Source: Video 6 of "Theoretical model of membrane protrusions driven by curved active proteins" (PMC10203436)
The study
The authors mostly simulate a closed membrane vesicle carrying curved protein complexes that push on the membrane as actin polymerization would, and compare the simulated shapes with living cells.

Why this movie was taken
It is part of the live-cell imaging for that comparison. The cells are human U251 glioblastoma cells with IRSp53 knocked out by CRISPR/Cas9 and GFP-IRSp53 put back (2–3 times the normal level). Green is GFP-IRSp53, a curved membrane protein; red is mCherry-lifeact, which marks actin filaments; overlap looks yellow to orange. There are two panels separated by a black band, probably an xy section (left) and an xz section (right) of one small region. 200 frames; no clock or scale bar is visible in the frames supplied, and the frame interval is not stated.

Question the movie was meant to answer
Where are IRSp53 and actin at the cell surface, and how, if at all, do their positions and the outline of the surface change over time?

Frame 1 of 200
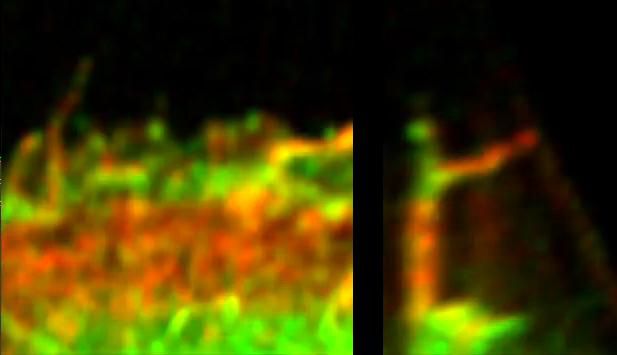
The cell edge here is probably a thin lamella, where membrane and actin shape each other. From other work, IRSp53 binds the inner face of the plasma membrane through its I-BAR domain, favours membrane that bulges outward, and links Rac and Cdc42 to actin regulators such as WAVE, VASP and Eps8. Filaments growing against the membrane push it out, and the resulting curvature can gather more IRSp53. The movie tests whether the protein and actin mark the same protrusive sites, and whether they move with the edge.

At the start, the two are already sorted into zones. GFP-IRSp53 is enriched in patches along the irregular margin, lifeact dominates a band just behind it, and IRSp53 becomes strong again further into the cell. A slender, filopodium-like process carries both and reaches well beyond the margin, while a thicker ridge with strong overlap is probably a fold or ruffle. In the probable xz section, the lamella is a thin actin-rich sheet with IRSp53 at its tip, joining a thicker IRSp53-rich region. A mainly actin-filled projection leaves the sheet with IRSp53 near its base, probably a raised ruffle or filopodium cut in section. A single frame cannot tell whether any of these is growing or retracting.

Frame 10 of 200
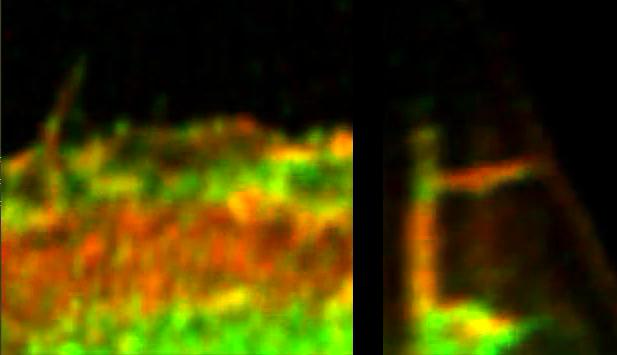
The lamella keeps its overall reach while remodelling its surface, which suggests that protrusion and retraction are roughly balanced here. The clearest movement is in the probable xz section, where the raised actin projection steadily swings back toward the thicker cell region. Its outer part moves farther than its base, which also shifts slightly inward. This resembles a ruffle folding rearward, probably carried by retrograde actin flow or myosin pull. Its far end meets an oblique boundary that may be the limit of the imaged volume, so its true length is uncertain.

Along the margin, a shallow lobe rounds outward and then flattens, with lifeact sometimes stronger than IRSp53 at its crest. A discrete IRSp53 spot beside it fades, so these marginal patches are more transient than the broad zoning, which persists. The filopodium-like process hardly changes length. Actin and IRSp53 thus share the protrusive edge without matching at every site, and the order of their recruitment cannot be read here.

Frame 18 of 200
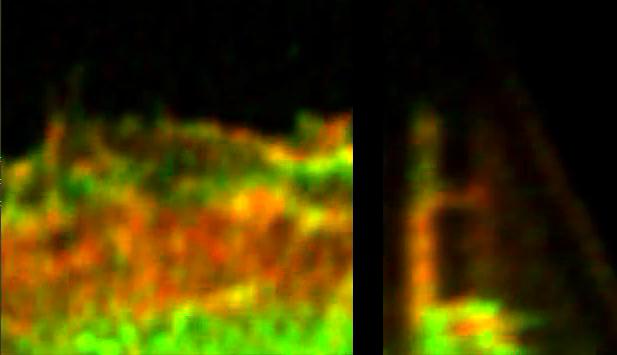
The raised actin projection is now being withdrawn or dismantled. In the probable xz section its free end comes steadily back toward the lamella, leaving less than half its earlier length, and its lifeact signal weakens as its base shifts further inward. Shortening, more than the folding I favoured earlier, now dominates. Filament disassembly with rearward flow would probably do this, although a ruffle or filopodium sliding sideways out of the section would look similar.

The lamella itself does not collapse with it: IRSp53 stays at its tip, gathering briefly into a brighter cap, and the tip ends slightly farther out. Along the margin the central lobe flattens further, while at its far flank a small actin-rich bump pushes out with IRSp53 mostly along its base and side. The long process fades distally and appears to resolve into two thin strands, so it is less stable than it looked. Retraction and protrusion thus run side by side.

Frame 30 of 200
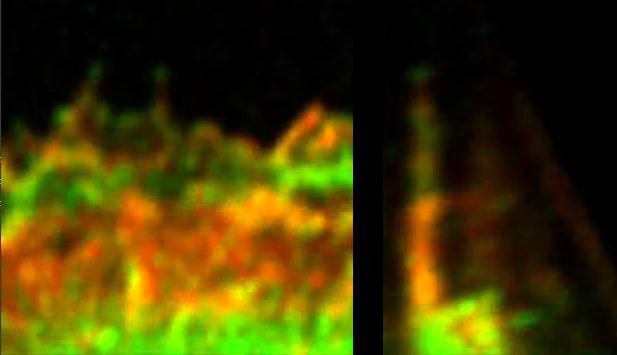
The margin is switching from a smooth lobe to pointed protrusions, probably as actin growth concentrates at a few sites. From the central margin a new filopodium-like process rises from a small bump and lengthens, and a distinct IRSp53 spot sits at its tip, beyond most of the lifeact. The side section's tip extends to a matching distance, also capped by IRSp53, so it probably cuts this process. From other work, IRSp53 recruits Ena/VASP proteins and Eps8 to the membrane (PMC6351565), and in neuronal cells it lines the sides of filopodia, coming close to the actin core mainly at the tips (PMC6385187). The tip spot here is compatible with such recruitment, but neither partner is imaged and the order cannot be read.

The two strands of the older process converge into one leaning process with a broader base and an IRSp53-rich end, so its earlier fading was not lasting loss. The far bump grows into a peak with a straight, actin-rich flank, while IRSp53 stays banded at its base, so tip enrichment is not universal. The raised projection lingers as a thin stub, then nearly disappears.

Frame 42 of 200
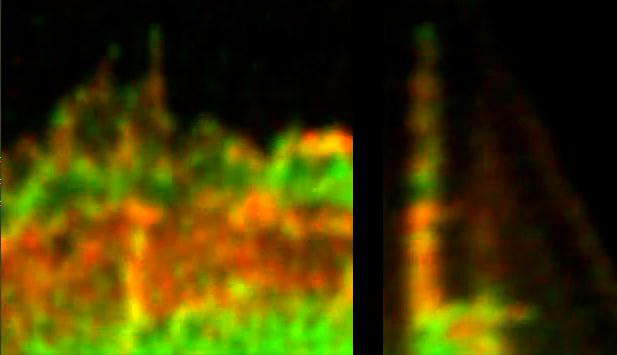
The filopodium-like processes and the membrane between them are now advancing together. The central process lengthens steadily, fastest toward the end of this interval, and keeps IRSp53 at its tip; the side section lengthens to match, supporting the idea that it cuts this process. The neighbouring process grows less, and a shallow web of membrane fills forward between the two. Filaments elongating at the tips probably set the points, while a branched network or membrane tension carries the sheet between them. The actin-rich band behind barely moves, so extension is confined to the front. Within that band, roughly behind the growing process, a narrow ridge of strong overlap lengthens from the IRSp53-rich region toward the margin, possibly a membrane fold with its own actin bundle.

The far peak does the opposite. Its straight flank rounds into a lobe, then its crest flattens and drops back, with lifeact gathered in a short cap. IRSp53 spreads from its basal band outward and around the near flank, so it builds up here without visible advance. IRSp53 enrichment alone therefore does not predict protrusion.

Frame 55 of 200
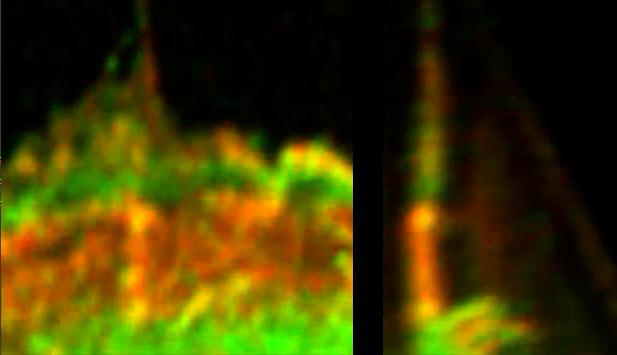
The central filopodium-like process is now in sustained extension: its tip leaves the field about halfway through this interval, in both views, so neither its final length nor its IRSp53 tip enrichment can be followed any longer. Lifeact follows into the visible distal shaft, consistent with filaments continuing to fill it. The neighbouring process leans over and its thin outer strand meets or closely approaches the central shaft, while the web between them becomes a tapered tent. Membrane tension or lateral zippering of actin bundles probably draws them together, though overlap in projection could mimic fusion.

The far lobe reorganises without net advance. Its short actin cap lengthens into an arch whose far side drops back. IRSp53 overlaps lifeact increasingly along this arch, while its broad band behind thins and dims. IRSp53 may be redistributing to the curved rim, or the lobe may be tilting or thinning. Here the actin cap was evident before the strong overlap, so IRSp53 enrichment need not come first.

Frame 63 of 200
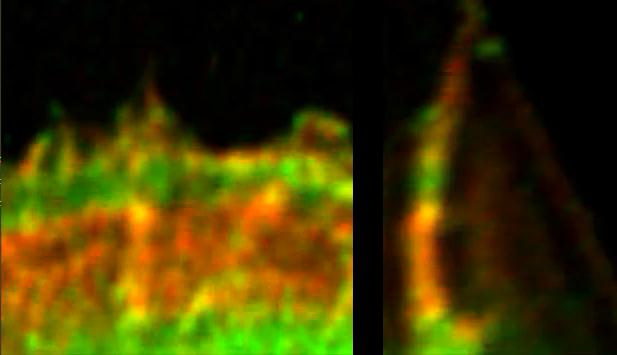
The central process is lifting away from the lamella's plane rather than simply retracting. It shrinks to a short spike in the probable xy section, yet in the side section it still runs out of the field, its outer half now bent toward the raised side. A bundle swinging up at a flexible base, perhaps pulled by rearward flow, would do this, though some real shortening cannot be excluded. An IRSp53 spot appears beside the bent shaft, either attached to it or on another process crossing the section. Behind the sheet, the thick IRSp53-rich region begins to collapse: from about frame 59 its raised top and finger-like tip drop quickly, so dorsal membrane is flattening or being drawn rearward.

The far lobe, by contrast, begins a fresh protrusion. A thin IRSp53-rich outline emerges ahead of the old arch, and lifeact becomes clear there only one or two frames later, the reverse of the earlier cap, although faint early actin could be missed. Between the two sites, the bumps flatten into a smooth, concave edge, with lifeact at the rim and IRSp53 behind, probably membrane under tension.

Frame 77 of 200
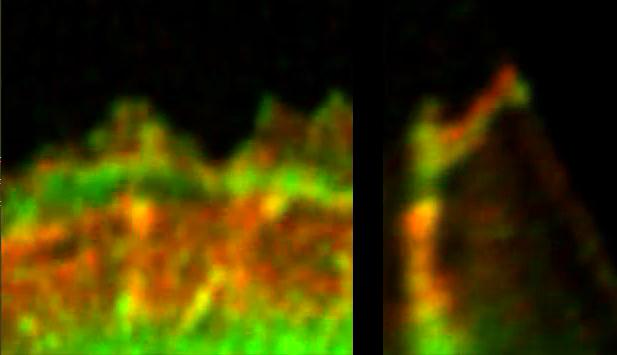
The lamella is replacing its raised process with a new front beneath it. In the side section the old process swings further toward the raised side, its visible end sliding back into view along the oblique volume limit, so true shortening is uncertain. From its substrate side an IRSp53-rich bulge grows into a separate forward branch, leaving a Y. This recreates the opening arrangement, so the first raised projection may also have been an earlier protrusion that lifted and folded back. The IRSp53 spot travels with the visible end, so it is probably attached. Meanwhile the thick IRSp53-rich region behind the sheet finishes sinking, with a small actin-rich finger left briefly on its front before it too is lost. The cell surface behind the lamella is thus flattening while the front renews itself.

In the xy section the spike and neighbouring points are lost first; then a broader central lobe advances. The far protrusion, actin-filled and IRSp53-outlined, widens into two IRSp53-enriched peaks. Between the two fronts, the smooth concavity narrows to a notch. New actin assembly probably drives both fronts.

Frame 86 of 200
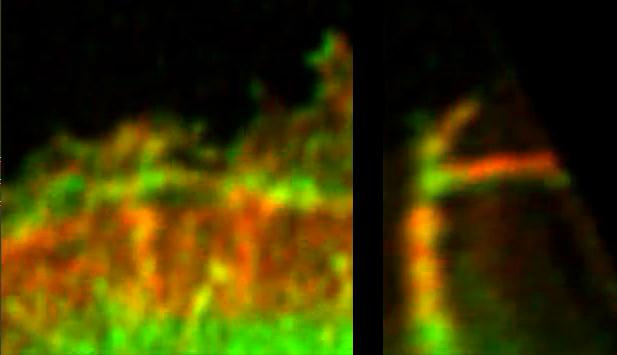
The raised process is folding back in a steady swing, and the front beneath it is starting to lift as well. In the side section the process turns from oblique to nearly perpendicular to the lamella, its base drifting rearward as in the first episode, probably through retrograde actin flow. Its end keeps sliding along the oblique volume limit, so its length is still unknown. Lifeact lines its forward face while IRSp53 lies along the cell-facing side and concentrates at the base; a lag between channels could exaggerate this offset. The new forward branch gains lifeact, extends, then bends toward the raised side, leaving a faint IRSp53 patch nearer the substrate.

In the xy section the central peak holds at first, then flattens into a ragged lobe. The outer far peak surges forward with IRSp53 along its rim, while its neighbour dwindles to a faint IRSp53 spot. The IRSp53 band behind both fronts roughly matches the raised base, suggesting a sheet-like ruffle.

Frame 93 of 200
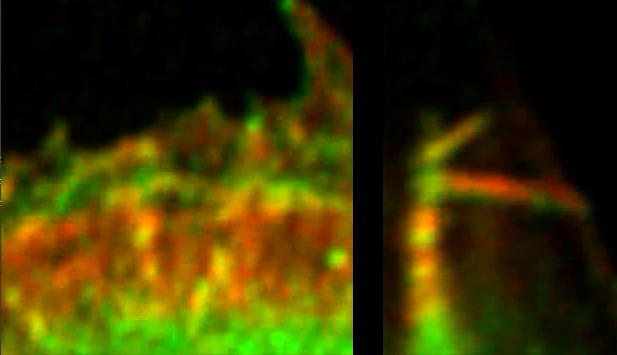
The raised process has swung past perpendicular and now leans back over the cell. In the side section its outer part sweeps much farther than its base, so hinging dominates over any rearward slide. Lifeact still lines the forward face, but the distal IRSp53 layer draws closer to it and the basal IRSp53 patch weakens. The matching band in the xy section also dims and breaks up, supporting a shared ruffle base that is now losing IRSp53. The front branch tilts the same way without clear lengthening and gains relative IRSp53 along its shaft, probably the next ruffle starting to lift.

Protrusion continues at the margin. The outer far peak tapers into an actin-filled horn, curves toward the centre and reaches the field limit, with IRSp53 at its tip and concave edge. Membrane fills the notch between the two fronts as the isolated IRSp53 spot there disappears. A rounded IRSp53 spot brightens within the actin band, possibly a vesicle or small dorsal protrusion.

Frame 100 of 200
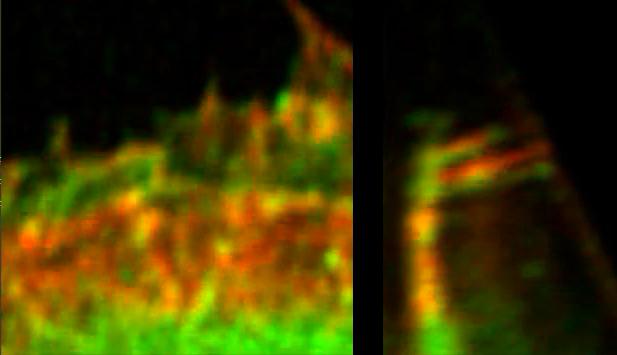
The raised process has reversed its swing, so rearward flow alone cannot explain its motion. In the side section it passes back through perpendicular and tilts toward the front, while the younger branch folds up toward it, leaving the two nearly parallel. Both probably hinge on flexible bases, pushed by uneven actin growth or pulled by membrane tension; fluid forces or a different part of a waving ruffle entering the section could look similar. IRSp53 still lies along the older process's cell-facing side although the swing has reversed, so a simple channel lag is a less likely cause of that offset. IRSp53 also marks the younger branch's far end, and a faint IRSp53 patch spreads beneath it with little lifeact, perhaps the next front.

Along the margin, the central lobe sharpens into an actin-rich spike. The far horn narrows and loses IRSp53 from its concave edge, while IRSp53 and lifeact brighten together near its base. The rounded IRSp53 spot within the actin band barely moves.

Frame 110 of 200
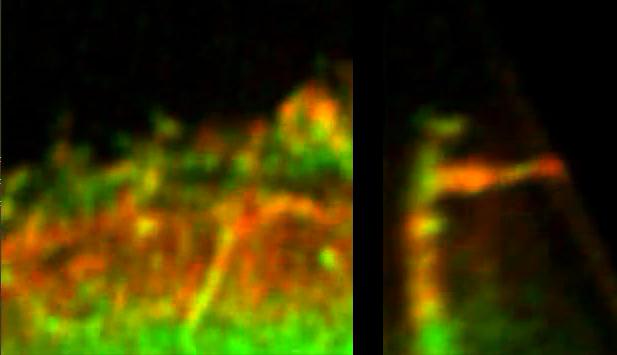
The two raised processes are collapsing into one, probably because their membranes touch and their actin bundles zip together. In the side section the gap between them closes quickly early on, leaving a thick, lifeact-rich stem with a thinner outer strand; the pair then only settles slowly back toward perpendicular. IRSp53's separate cell-facing layer is lost into this overlap, so that sidedness was not permanent. Ruffle walls closing together, or another part of the fold entering the section, could look similar. Ahead of the stem, the faint IRSp53 patch becomes a short projection toward the raised side, with little lifeact at first, probably the next fold.

Along the margin the far horn withdraws and the central spike flattens. At the horn's base IRSp53 and lifeact form a ring, perhaps a hollow protrusion cut across, which becomes the new blunt peak. Behind the edge, a straight IRSp53-rich line lengthens early across the actin band and persists, possibly a membrane fold or a process lying back over the cell.

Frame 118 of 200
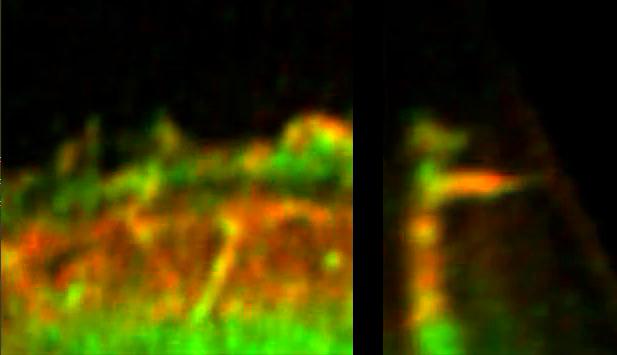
The raised stem is now being shortened from its far end, as the first raised projection was. In the side section its thin outer strand breaks up first, then the end at the volume limit fades quickly, leaving a short taper and a faint distal thread. The proximal half keeps strong lifeact and stays nearly perpendicular, so distal filaments are probably disassembling or sliding out of the section, rather than the whole bundle folding away. Ahead of it, the IRSp53-rich projection barely lengthens but broadens and gains lifeact, probably as actin fills the next fold.

Along the margin, the far peak sinks and its ring opens toward the cell. Lifeact gathers along the outer arch while IRSp53 fills the region behind, which favours a curved ruffle crest over the hollow protrusion I suggested. Elsewhere small IRSp53-bearing points sharpen, so local protrusion continues. The straight line behind the edge persists, but its forward end becomes an IRSp53-rich knob as the actin streak beyond it fades.

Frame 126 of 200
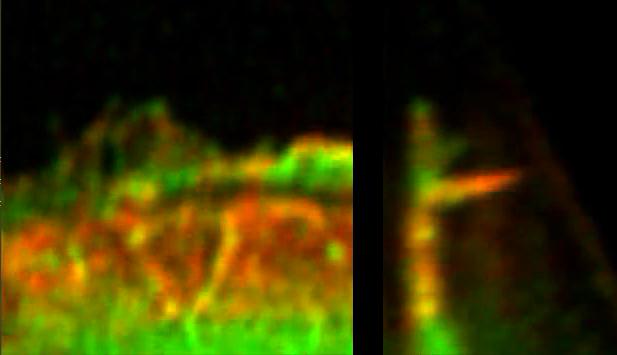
The lamella is pushing out a new front while the raised stem stops shortening. In the side section the sheet's tip advances as a narrow, IRSp53-bearing extension, and the small projection ahead of the stem dims and thins instead of growing into the next fold, as I had guessed. Its membrane may have been drawn into the advancing tip, or it has left the section. The stem loses its distal thread early, then nearly keeps its length; its base slips rearward while its far end tilts forward, consistent with retrograde flow at the base and a less constrained end.

In the xy section, the separate central points become a broader, webbed lobe that moves outward with both markers. The far peak does the opposite: it sinks and flattens, yet IRSp53 brightens beneath its thinning lifeact rim, most clearly late on. Summed over the shrinking peak, IRSp53 falls, though less than lifeact, so it is concentrating there, probably as membrane crowds together, and need not be newly recruited. Behind the edge, the straight line's IRSp53-rich knob weakens while the line stays continuous with an actin-rich arch, which favours a curved membrane fold.

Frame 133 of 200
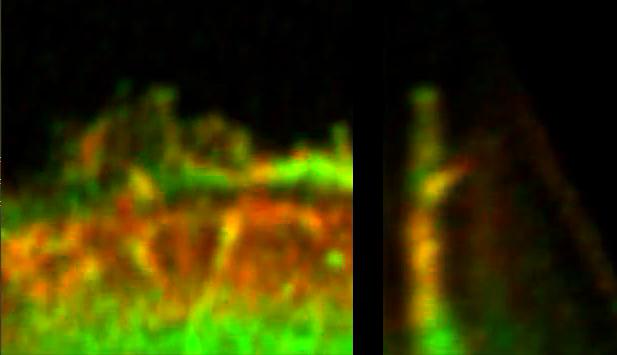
The raised stem resumes its withdrawal, so the pause I described was brief. In the side section it loses more than half of its visible length, tilts further toward the front and dims distally, while its base stays put and keeps both markers. Filaments are probably being lost at the far end faster than they are replaced; sliding out of the section remains possible. The lamella's tip beneath still edges forward, capped by IRSp53.

Along the margin, the central lobe's inner peak sharpens with IRSp53 at its end, and a rounded protrusion beside it grows steadily, its IRSp53-bearing outline enclosing lifeact. The far peak flattens as its actin rim breaks up, leaving an IRSp53-rich band that extends toward the central lobe. Late on, a small IRSp53-rich spike with little lifeact rises from that band, so a retreating, IRSp53-enriched edge can begin protruding again, although dim early actin could be missed.

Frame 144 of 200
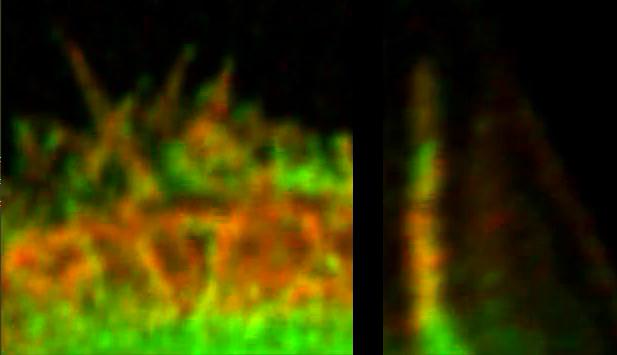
The lamella surges forward and turns from a lobed sheet into a fringe of filopodium-like points as its raised stem is resorbed. The near flank, which had lain well back, leads the change: from about frame 136 it throws out small IRSp53-bearing points joined by a faint, open web, advancing by about one sixth of the field's height. In the side section the stem shrinks to a stub and then merges with the sheet. Both markers remain together along its former base, so actin is lost from the projection and not from its root. The tip beneath advances but loses its IRSp53 cap, so the cap is not needed at every moment of advance.

Along the margin, the central lobe and its rounded neighbour sharpen early into actin-filled spikes, one with IRSp53 at its tip, another with it along a flank. A longer process then comes into view late, faint at first over much of its length, crossing an older strand; it may have swung into the section rather than grown there. The far IRSp53 band breaks up as small IRSp53-bearing points advance from it. An actin-rich bridge now links this front to the band behind, perhaps anchoring it.

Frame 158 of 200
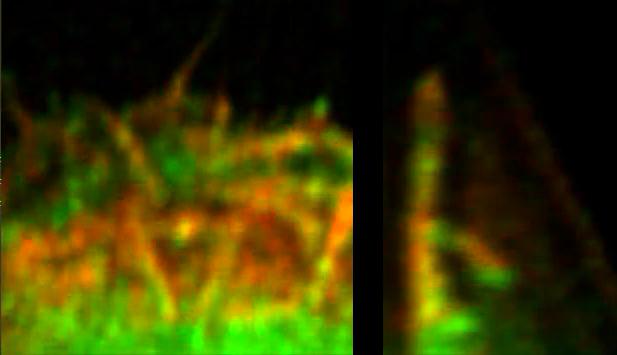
The lamella is raising a new projection from its upper surface, well behind the front, so protrusion is not confined to the margin. In the side section it begins as a faint stub, clearest in lifeact, and an IRSp53 spot stands at its end within about a frame, too close to rank the two. It lengthens and tilts back toward the cell, keeping a strong IRSp53 cap. Filament growth probably pushes the tip while rearward flow tilts it. The thick IRSp53-rich region behind starts to rise again. The sheet's tip meanwhile draws back slightly.

Along the margin, the near flank goes on advancing early, then largely holds as a faint, open web with small IRSp53-bearing points. The crossing process loses its distal half and the actin spike shrinks, but the process between them lengthens into a thin thread reaching the field limit. The far IRSp53 band dims as an actin-rich arch forms ahead of it, and a small strand rises there with IRSp53 at its tip, suggesting renewed actin assembly. A separate actin-rich strand, with IRSp53 at its cellward end, brightens over the far part of the band.

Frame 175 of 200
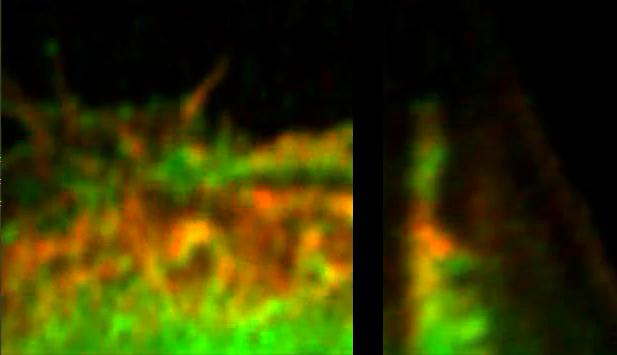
The lamella's new upper projection is short-lived: it keeps extending back over the cell, then is lost within a few frames. In the side section its IRSp53 cap stays at the advancing end until distal lifeact thins. Shaft and cap then fade almost together, leaving a lifeact-rich knob with IRSp53 beneath. Rapid disassembly or a sideways swing out of the section could both explain this. Behind it, the thick IRSp53-rich region keeps rising, so dorsal membrane is building up again where it had earlier collapsed. In the xy section a hooked strand of strong overlap brightens near the projection's base, perhaps its root, while the separate far strand fades.

The sheet's tip retracts steadily and loses lifeact more than IRSp53, suggesting that IRSp53 lingers on curved membrane. Along the margin, the thin thread holds for about half the interval, then shortens, while another filopodium-like process extends from the near flank with IRSp53 at its tip. The far arch first advances as an actin-filled, blunt lobe, then settles into a low wedge with an IRSp53-rich band along its rear.

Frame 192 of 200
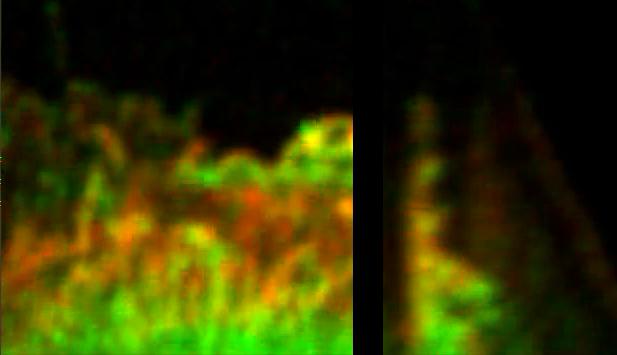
The lamella has stopped retracting and is now protruding mostly from its far lobe. The low wedge there rounds up with a steep near flank, and lifeact then gathers along the crest. Next a second rounded outline, carrying both markers, rises ahead of this cap on its far side, ending with a spot of strong overlap at the near shoulder where IRSp53 brightens last. Actin probably drives the advance, with IRSp53 joining on the newly curved rim. Beside it, a lifeact arch rises from an IRSp53 patch and settles into a small bump, so IRSp53 comes first here.

The thin thread, now a short actin-rich spike, shrinks steadily to a stub, while the near-flank process with IRSp53 at its tip lengthens almost to the field limit as its shaft dims, either thinning or leaving the section. In the side section the sheet's tip holds position. The lifeact-rich knob left by the last projection loses its sharp outline in a broad slope with more IRSp53 overlap, and several short IRSp53-rich fingers rise from the thick region behind, so that dorsal surface is folding again.

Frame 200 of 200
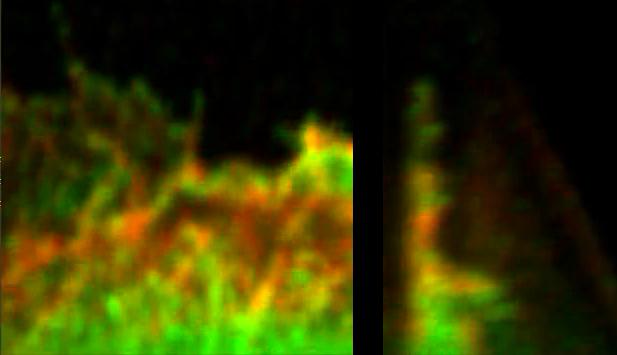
The lamella starts another upper projection as the movie ends, drawing on the folded dorsal surface behind the front. In the side section the broad slope sharpens early into a short, nearly perpendicular shelf, with lifeact along its forward face and IRSp53 beneath on the cell-facing side, as in the earlier raised process. The sheet's tip edges forward with mainly IRSp53.

Along the margin, the far lobe's shoulder narrows to a point. Lifeact concentrates at its apex while strong IRSp53 lies behind and along the near flank, with small IRSp53-bearing spikes to the side; filament growth is probably focusing there. The neighbouring bump flattens. A thin, IRSp53-bearing process becomes distinct above the actin spike's stub, while the long process's shaft becomes continuous again, so its earlier dimming was not loss.

Across the movie, IRSp53 and actin repeatedly share protrusive sites, but their order and overlap vary, and IRSp53 also persists where the edge retreats.

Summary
The lamella continually remodels its edge and upper surface while its broad zoning persists: an IRSp53-bearing margin, an actin-rich band and an IRSp53-rich region further into the cell. Actin filaments probably push the membrane out while IRSp53 gathers on the resulting curvature, although the movie shows where the markers lie rather than what drives the motion. From frames 1 to 30 a raised, actin-rich projection swings back and nearly disappears. A filopodium-like process then extends out of the field by about frame 50, lifts by frames 63–77, and swings back and forth through frame 100. It appears to merge with a younger branch by frame 110, then shrinks until about frame 144. Another upper projection forms and disappears between frames 149 and 171, and a third starts by frame 200. The thick IRSp53-rich dorsal surface behind the sheet collapses at frames 59–77 and builds up again after about frame 150. Meanwhile neighbouring sites along the margin advance and retreat independently: the near flank draws back until about frame 133, then surges forward by nearly a quarter of the field's height by frame 151. Without a frame interval, no rates can be given.

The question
The movie answers this partly. IRSp53 and actin share many protrusions, but their positions differ in detail. IRSp53 often marks tips, rims and bases, while lifeact fills shafts and the band behind the margin (frames 1, 30, 100). Both change with the outline: IRSp53 rides the tip of the growing process (frames 30–42) and outlines a new lobe one or two frames before lifeact is clear (frames 57–61). Elsewhere an actin cap comes first (frames 42–55), and in the late upper projection the two appear within about a frame (149–150). IRSp53 also concentrates along a retreating edge (frames 118–133). Recruitment order is therefore not fixed, and causation is not tested. The side section cuts through the central margin, so structures at the flanks have no side view; movement out of section limits the answer further.

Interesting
First, as the far peak sinks (frames 106–133), IRSp53 in its brightest part rises by about half, while its total over the peak falls by about 40% and lifeact by about 60%. Membrane crowding into a fold could do this without new recruitment, with actin lost faster. I am moderately sure of the pattern; a membrane marker with volumetric imaging would separate enrichment from extra membrane.

Second, a raised process carries lifeact on its forward face and IRSp53 on its cell-facing side (frames 86–100), and the last fold looks similar (frame 200). The two faces may differ in curvature or actin growth. Confidence is moderate: the offset survives a reversed swing, which argues against a channel lag, and nearly vanishes in the merged stem (frames 105–118), which argues against a fixed misalignment. Simultaneous two-channel imaging and an I-BAR mutant would test it.

Third, raised processes swing both ways (frames 77–100), suggesting a flexible base on which flow, tension and uneven actin growth compete. In other cells, filopodia sweep and buckle as their actin shaft twists (PMC8960877), which could also contribute. Confidence is low to moderate, since a waving ruffle entering the section could mimic this. Tracking whole volumes, with and without inhibition of myosins or Arp2/3, would help.

